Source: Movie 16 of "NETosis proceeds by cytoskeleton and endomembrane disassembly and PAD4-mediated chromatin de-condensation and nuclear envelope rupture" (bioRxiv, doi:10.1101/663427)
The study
The authors film living mouse and human blood neutrophils and a neutrophil-like cell line after stimuli used to induce NETosis, the process by which neutrophils put out DNA traps. They follow cell shape, DNA, organelles and cytoskeleton, and test the role of PAD4, an enzyme that converts arginine to citrulline in proteins, including histones.

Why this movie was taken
It compares blood neutrophils (Ms PMN) from a wild-type mouse (left column) and a PAD4-knockout mouse (Padi4 KO, right column). Top row: focal plane at the coverslip (Z = 0 µm); bottom row: same cells 3 µm higher. Grey is DIC; red is SiR-DNA, a live DNA stain, by spinning-disk confocal. Ionomycin, a calcium ionophore (4 µM), is added when the "+Ionomycin" label appears. Frames are 2 min apart; the clock runs from -6 to 234 min, with zero set by a cell-surface event the authors chose, not by drug addition. Scale bar 5 µm.

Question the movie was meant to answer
How do the cell and its DNA behave over time after ionomycin, and does this differ between cells with and without PAD4?

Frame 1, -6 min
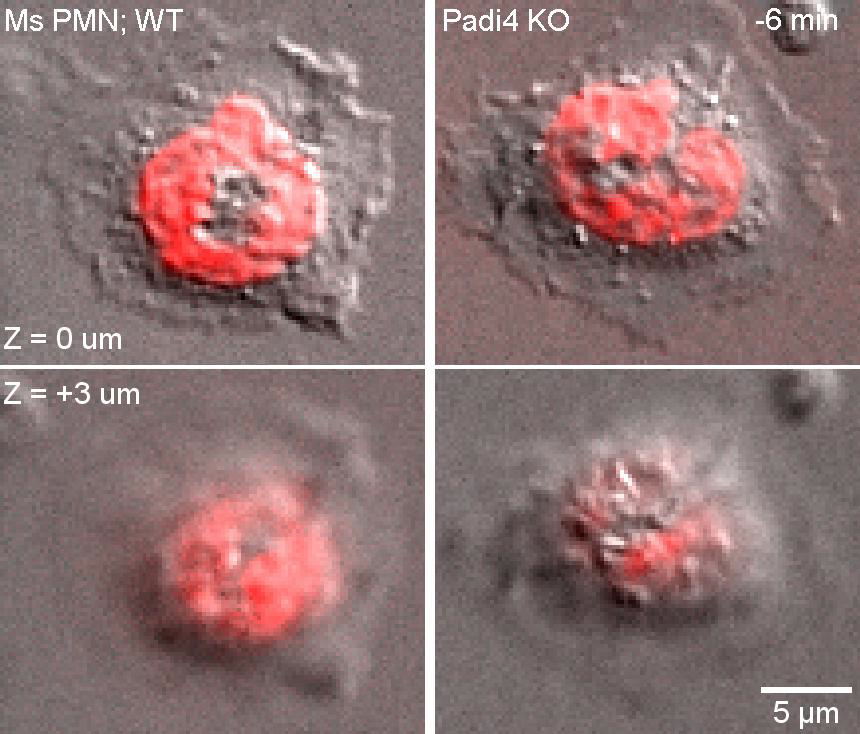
These are two living blood neutrophils, short-lived killer cells whose cytoplasm is packed with protease-filled granules and whose folded nucleus holds condensed chromatin inside a lamina and envelope. An actin cortex and adhesions let them crawl and spread. In NETosis, known from other work, that order is dismantled: chromatin decondenses, the nuclear envelope and plasma membrane rupture, and DNA spills out. Ionomycin will carry calcium into the cells, bypassing receptors. Calcium activates PAD4, which citrullinates histones, removing positive charge and loosening their grip on DNA. The knockout therefore asks which steps need PAD4 and which follow from calcium alone.

No ionomycin label is showing yet, so this is the baseline. Both cells are alive and adherent, spread into thin lamellae with ruffled margins at the coverslip, probably actin-driven. SiR-DNA is confined to sharply bounded nuclei: the wild-type nucleus forms the ring typical of mouse neutrophils, with granular cytoplasm in its hole, and the knockout nucleus is a lobed, notched ring. Uneven staining suggests chromatin still divided into dense and looser regions. Three micrometres up, the wild-type nucleus still fills much of the cell body while the knockout shows less DNA, probably because its nucleus lies flatter or lower, which need not reflect genotype.

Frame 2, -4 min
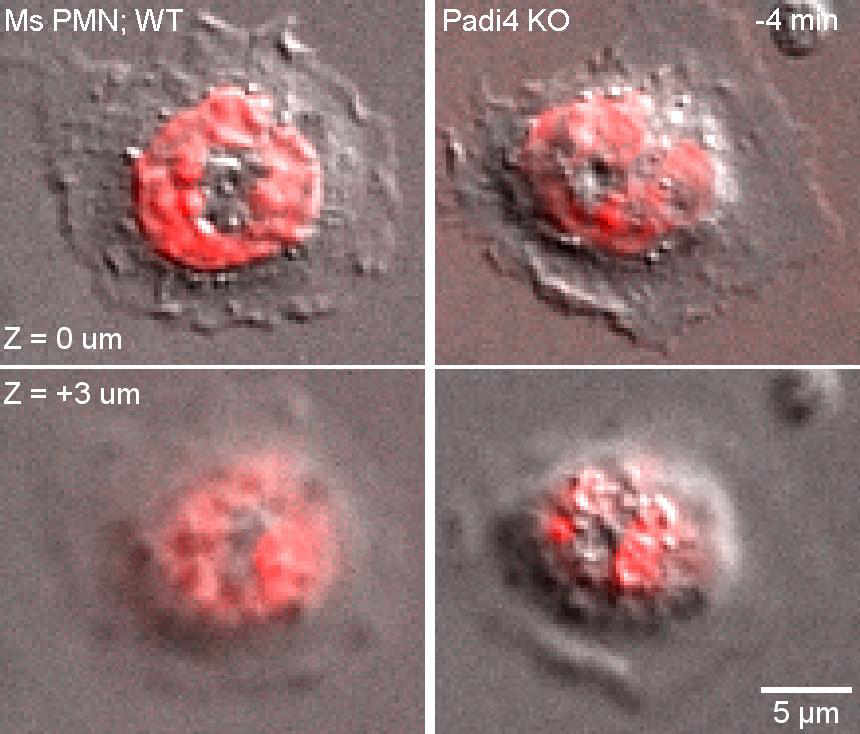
Both neutrophils are still unstimulated, with no ionomycin label yet, and they keep remodelling their edges and shifting their nuclei within two minutes. The knockout cell has thrown up a long ruffle along one margin of its lamella, where the edge was thin and flat before. The fold is tall enough to show 3 µm above the coverslip. Such ruffles usually form when branched actin pushes up membrane that is not firmly anchored, so PAD4 is evidently not needed for this motility. The wild-type lamella has also rearranged, now surrounding the cell body more evenly.

The nuclei deform but stay sharply bounded. The wild-type ring has become rounder as its protruding lobe drew in, and the knockout nucleus now shows more DNA in the upper plane and less intense signal at the coverslip. This supports the earlier view that its height difference reflected position rather than genotype; probably cytoskeletal forces moved or tilted the pliable nucleus. Neither cell shows chromatin dispersal.

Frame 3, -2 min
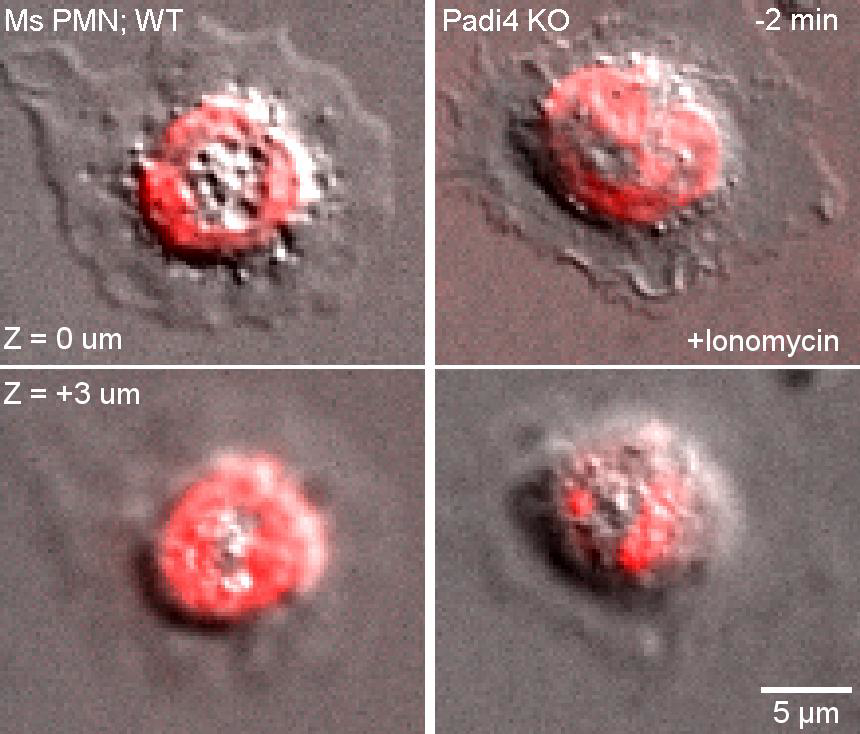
Ionomycin has just been added, and within at most two minutes both neutrophils change shape, with the cell body drawing up while the lamella stays spread. The wild-type body narrows at the coverslip and looks steeper-sided 3 µm up, where its DNA is now sharper. The knockout body also becomes more compact and steep-edged. Calcium entry probably drives this through myosin contraction and cortical actin remodelling, although a small focus shift at drug addition could exaggerate the height change.

The wild-type margin loses many of its fine folds and becomes a smoother, thin sheet. In the knockout, the long ruffle gives way to shorter folds, which could still be ordinary ruffle turnover.

The wild-type nuclear ring tightens around coarser, granule-like cytoplasm, and the knockout nucleus becomes a smoother oval. Both nuclei stay sharply bounded, so the cells are probably squeezing them rather than decondensing their chromatin. Since both genotypes respond, this early rounding does not appear to need PAD4.

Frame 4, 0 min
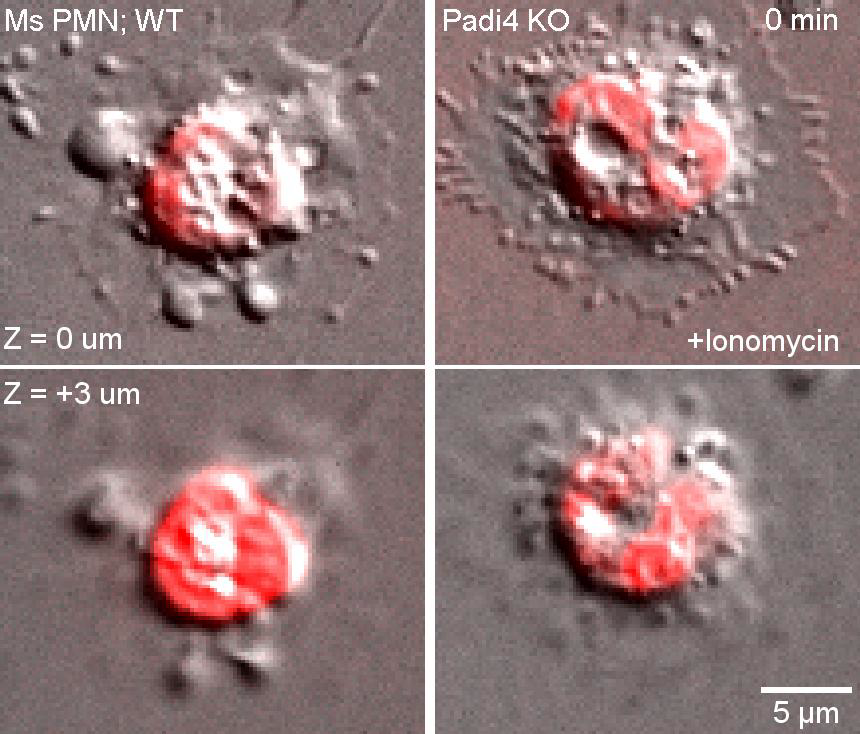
Both neutrophils begin blebbing and vesiculating within two minutes, which is probably the surface event chosen as time zero. In the wild-type cell, rounded, DNA-free blebs about 2-3 µm across swell beside the body, while its continuous lamella is reduced to scattered vesicles and fragments. The knockout makes many smaller blebs around its body, and its lamellar margin breaks into beads along the former outline. This suggests membrane collapsing where it remained adherent. Sustained calcium probably weakens the actin cortex and its membrane anchors, through severing proteins such as gelsolin and the protease calpain, letting cytoplasmic pressure push membrane outward. Single frames cannot show which vesicles have detached.

The nuclei continue to move upward or reshape: wild-type DNA fades at the coverslip but strengthens 3 µm up, and the knockout nucleus shows wider gaps between lobes and more DNA above. SiR-DNA stays within the cell bodies, so membrane remodelling precedes any DNA release and does not require PAD4. With one cell each, the bleb-size difference may not reflect genotype.

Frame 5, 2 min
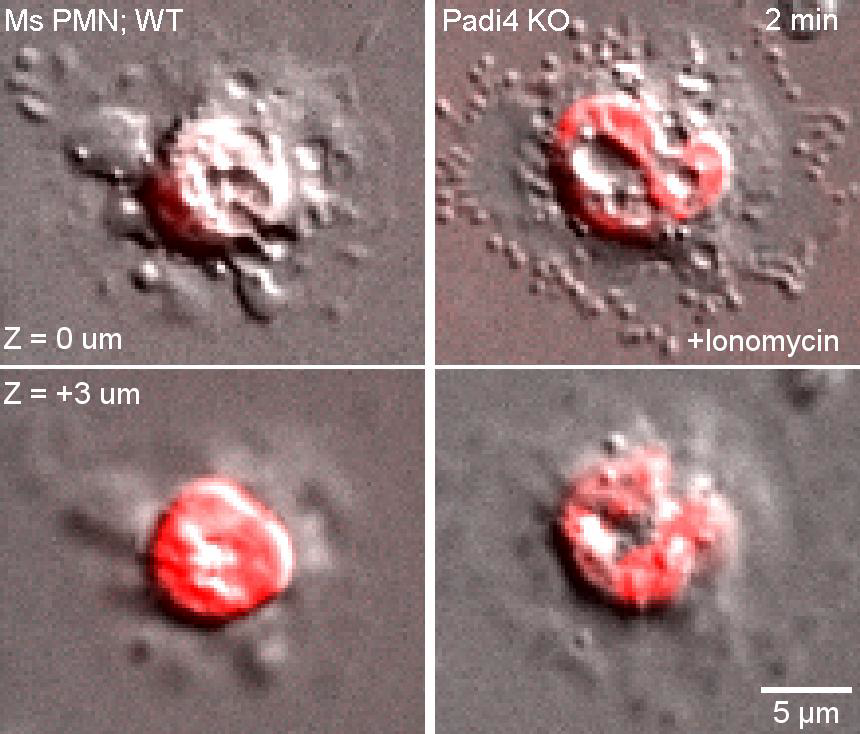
Both neutrophils now move from blebbing to breaking up their peripheral membrane, while the cell bodies become smoother and more compact. In the knockout, the beaded lamellar margin separates into discrete submicrometre vesicles still lying along the old outline, and fewer blebs project around the body 3 µm up. The vesicles have probably pinched off but remain stuck to the coverslip, although thin tethers would not be resolved. In the wild-type cell, the large bleb beside the body flattens into an irregular patch and another below it fades, so these blebs are collapsing, bursting or detaching rather than growing. Calcium-driven loss of cortical support probably continues in both.

The wild-type body rounds further, its DNA dimming at the coverslip while filling the upper plane, which fits a nucleus lifted with the rounding cell. The knockout nucleus stays low enough to show two loops around DNA-free cytoplasm. Both nuclear edges remain distinct and no DNA spreads outward, so there is still no clear PAD4-dependent decondensation.

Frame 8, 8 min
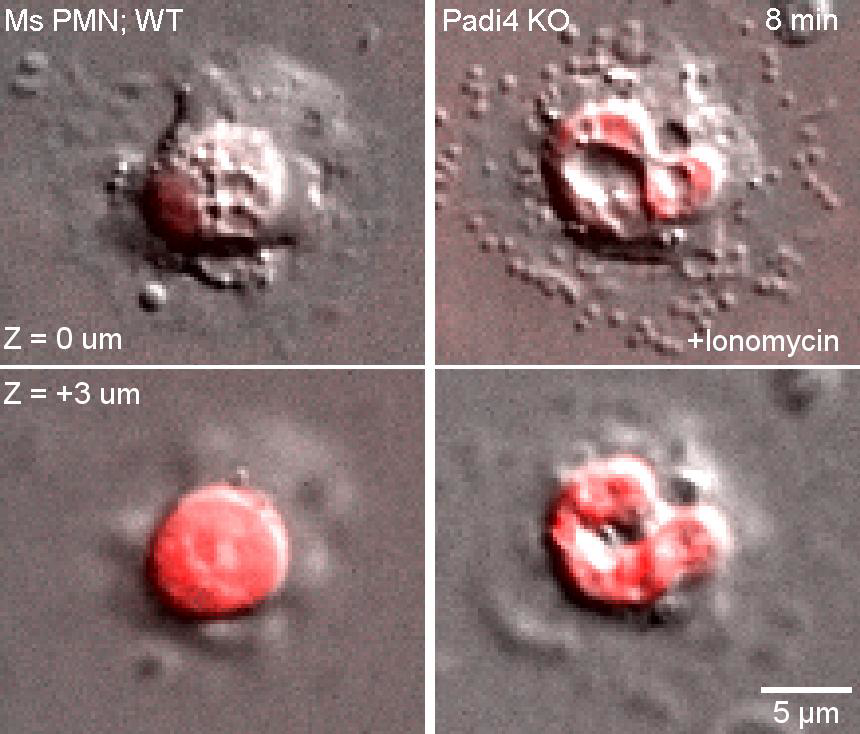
The wild-type nucleus is now losing its internal organisation, the first step here that may depend on PAD4. In the upper plane, its dense chromatin patches fade by about 4-6 min, and by 8 min SiR-DNA fills a smooth, nearly round disc of much the same width. Citrullinated histones have probably begun to loosen their hold on DNA, so that condensed and open regions blend, perhaps as the lamina also slackens. Rounding and lifting of the nucleus could contribute, but would not readily erase its texture. The DNA stays sharply bounded, so nothing has been released.

The knockout nucleus keeps its lobes, central gap and uneven staining, although its DNA also dims at the coverslip. With one cell each, this is suggestive rather than proof.

Surface breakdown has slowed in both cells. The wild-type side bleb shrinks to small remnants and its basal cytoplasm becomes coarsely vesicular, possibly from fragmenting internal membranes. The knockout's shed vesicles mostly stay in place, while a rounded, DNA-free bleb swells beside its nuclear lobes.

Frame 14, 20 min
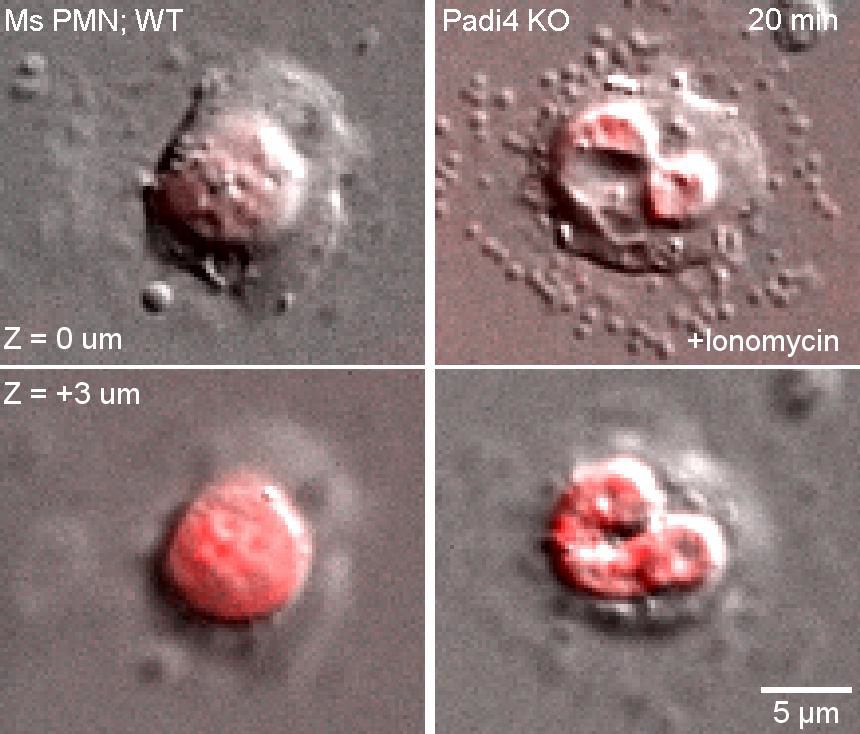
The wild-type nuclear envelope and lamina probably rupture between 18 and 20 min, letting loosened chromatin swell into the cytoplasm. From 8 to 18 min the DNA disc 3 µm up stays smooth and taut but draws in by about a fifth in area, probably as the nucleus rounds up. Within one two-minute step it then turns angular and mottled and gains about a third in area, and pale SiR-DNA spreads past its former rim on one side. The signal rises at both heights, roughly doubling at the coverslip, so a nucleus merely settling downward would not explain it. In another wild-type neutrophil of this study, the same abrupt step coincides with the ER-dye-stained nuclear envelope breaking into fragments. The DNA stays within the cell body, so the plasma membrane probably still retains it.

The knockout nucleus loses most of its signal at the coverslip as it probably lifts, but 3 µm up it keeps its lobes, gap and dense patches. In other work, PAD4-deficient mouse neutrophils given ionomycin keep lamin B1 and do not decondense (PMC6817590). Its cytoplasm, however, slowly clears and widens into a thin, smooth-edged skirt inside the stationary shed vesicles, and a comparable veil surrounds the wild-type body. This shared change is probably swelling or relaxation after cortical actin loss, independent of PAD4.

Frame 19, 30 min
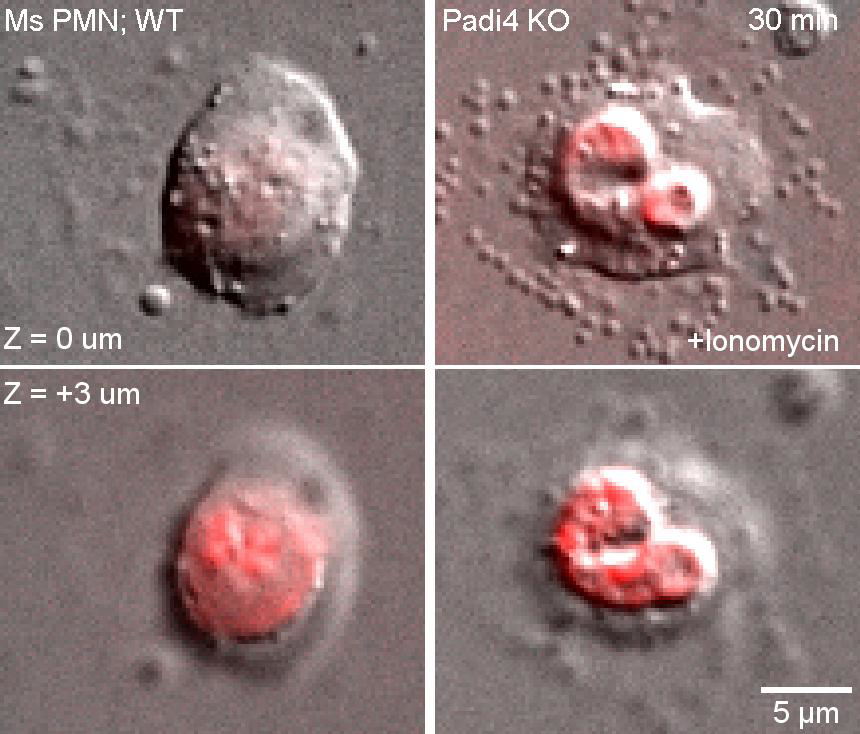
The wild-type cell is swelling into a smooth, taut envelope around chromatin that has escaped its nucleus, probably because sustained calcium has disabled the cortex and ion balance, drawing in water. Its faint veil gains relief gradually, becoming a steep oval margin by 28-30 min that is also clear 3 µm up, while granules scatter through the basal cytoplasm. This margin is probably the plasma membrane lifting off the DNA. The DNA mass keeps enlarging until about 24 min, when it is roughly half as large again as before the 18-20 min step, and its rim softens; then it holds. Its edge stays fairly distinct on most sides but blurs toward the widest cytoplasm. Chromatin therefore probably swelled out through a local opening and now behaves like a cohesive gel, perhaps with envelope remnants around it, rather than dispersing freely.

The knockout nucleus still has dense, sharply bounded lobes. Between 28 and 30 min the steep, pointed body edge beside the larger lobe draws in, and more DNA returns to the coverslip plane while the DNA-free hollow under that lobe narrows but persists. The cytoplasm beneath the nucleus is probably emptying and letting it settle, so cell deterioration proceeds without PAD4 while chromatin stays compact.

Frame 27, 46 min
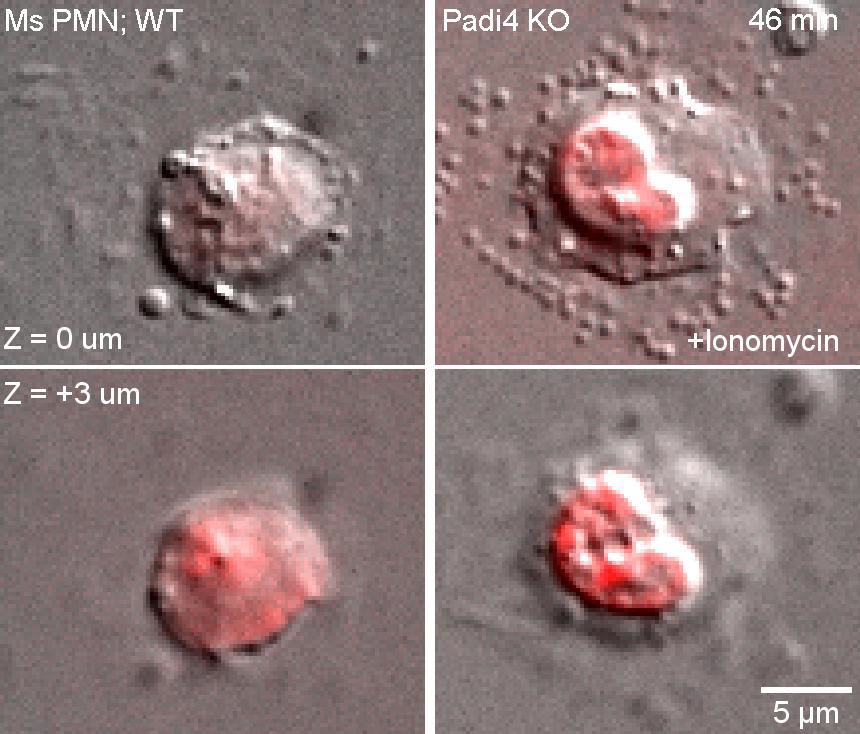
The wild-type plasma membrane appears to rupture, an abrupt end to a slow swelling. Between 32 and 36 min its oval envelope rounded up, probably as water entry raised tension and remaining attachments let go, then held taut until 44 min with a DNA-free crescent beside the DNA mass. By 46 min the smooth wall and crescent are gone, leaving crumpled membrane and vesicles along the former outline. Pressure has probably been lost through a tear.

The DNA mass, which had drawn in slightly inside the taut cell, widens by about a tenth in the same two minutes, so SiR-DNA reaches farther into former cytoplasm with a blurred rim on that side. Chromatin that had already left the nucleus is probably spreading as confinement is lost, although membrane collapsing onto it could contribute. Nuclear rupture and plasma-membrane rupture are therefore probably separate events, some 26 min apart; in other work, swelling chromatin is proposed to drive both (PMC6138659). DNA has not yet spread beyond the cell's former footprint.

The knockout nucleus rounds its lobes and closes the gap between them, becoming bean-shaped and slightly smaller, so nuclear reshaping can occur without PAD4. Its chromatin stays dense, patchy and sharply bounded inside the persistent skirt.

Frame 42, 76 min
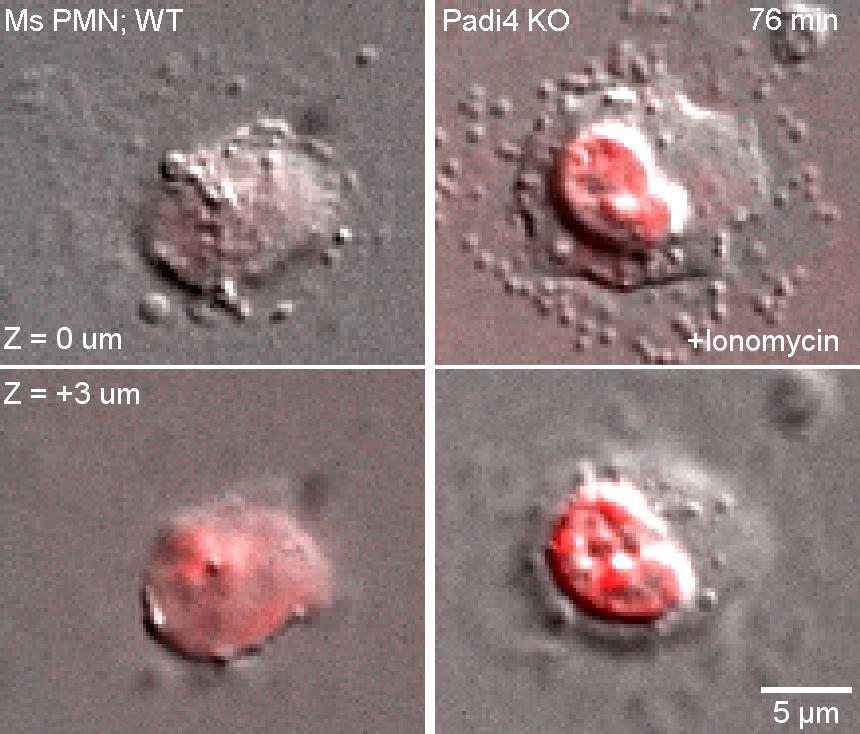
The wild-type cell is now a slowly relaxing remnant rather than a pressurised one, which fits the loss of tension inferred at 46 min. Its collapsed membrane and attached vesicles stay almost in place. The DNA-filled body becomes less round and spreads slightly at its edges, mostly late in the interval. SiR-DNA grows paler and more even, blurring toward the former cytoplasm, probably because loosened chromatin is diluting into more space. Bleaching alone is less likely, since the knockout nucleus does not dim. DNA still remains within the old footprint, so membrane remnants or the chromatin's own entanglement are probably holding it.

The knockout nucleus keeps dense, sharply bounded chromatin and its shallow notch. Three micrometres up it grows slightly brighter and no larger, so it is holding or gently compacting rather than loosening. From about 62 min, faint patchy SiR-DNA signal appears in the skirt beside it. This could be a small DNA leak or dye binding to cell debris, but the main chromatin mass has not decondensed, so prolonged calcium exposure without PAD4 has not reproduced the wild-type change.

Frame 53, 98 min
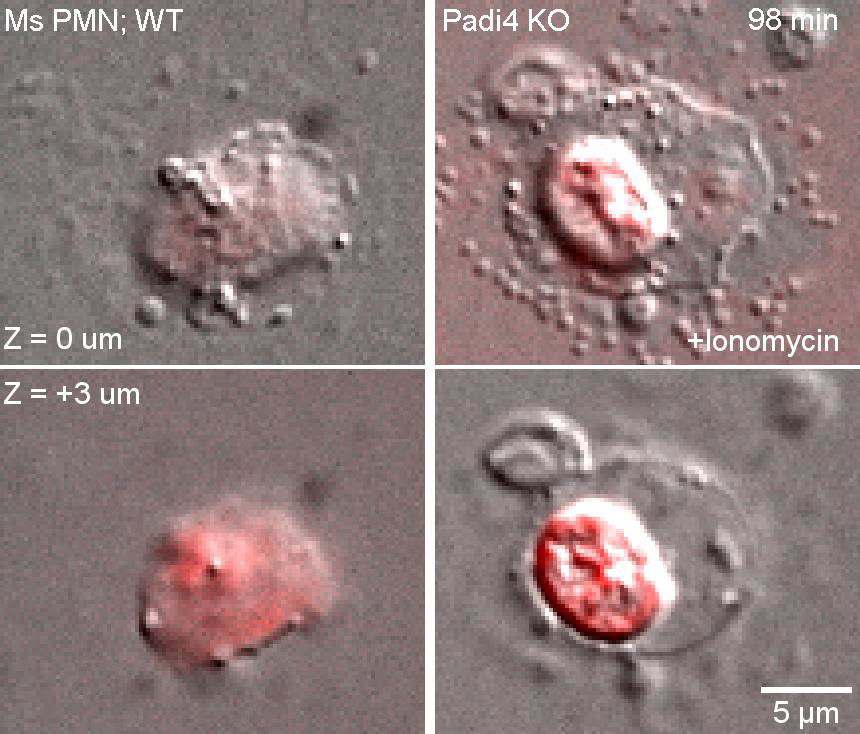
The knockout neutrophil is now swelling as the wild-type cell did before 46 min. From about 90 min its flat skirt lifts off the coverslip, its angular basal edge lets go of old anchor points, and by 98 min a thin, rounded margin stands clear 3 µm up. Water is probably entering a cell that has lost cortical support and ion balance, so ballooning of the plasma membrane does not need PAD4, though it comes much later here.

The nucleus loses its remaining notch and becomes a smooth oval, yet its chromatin stays coarse, bright and sharply bounded. The SiR-DNA patch in the skirt becomes more distinct but stays small, leaving leaked DNA or stained debris possible.

The DNA-free, cup-shaped body of about 6 µm that appears abruptly beside the knockout cell by 84 min is probably a red blood cell that settled there, rather than a bleb.

The wild-type remnant changes little; its diffuse DNA blurs slightly further but stays within the old footprint.

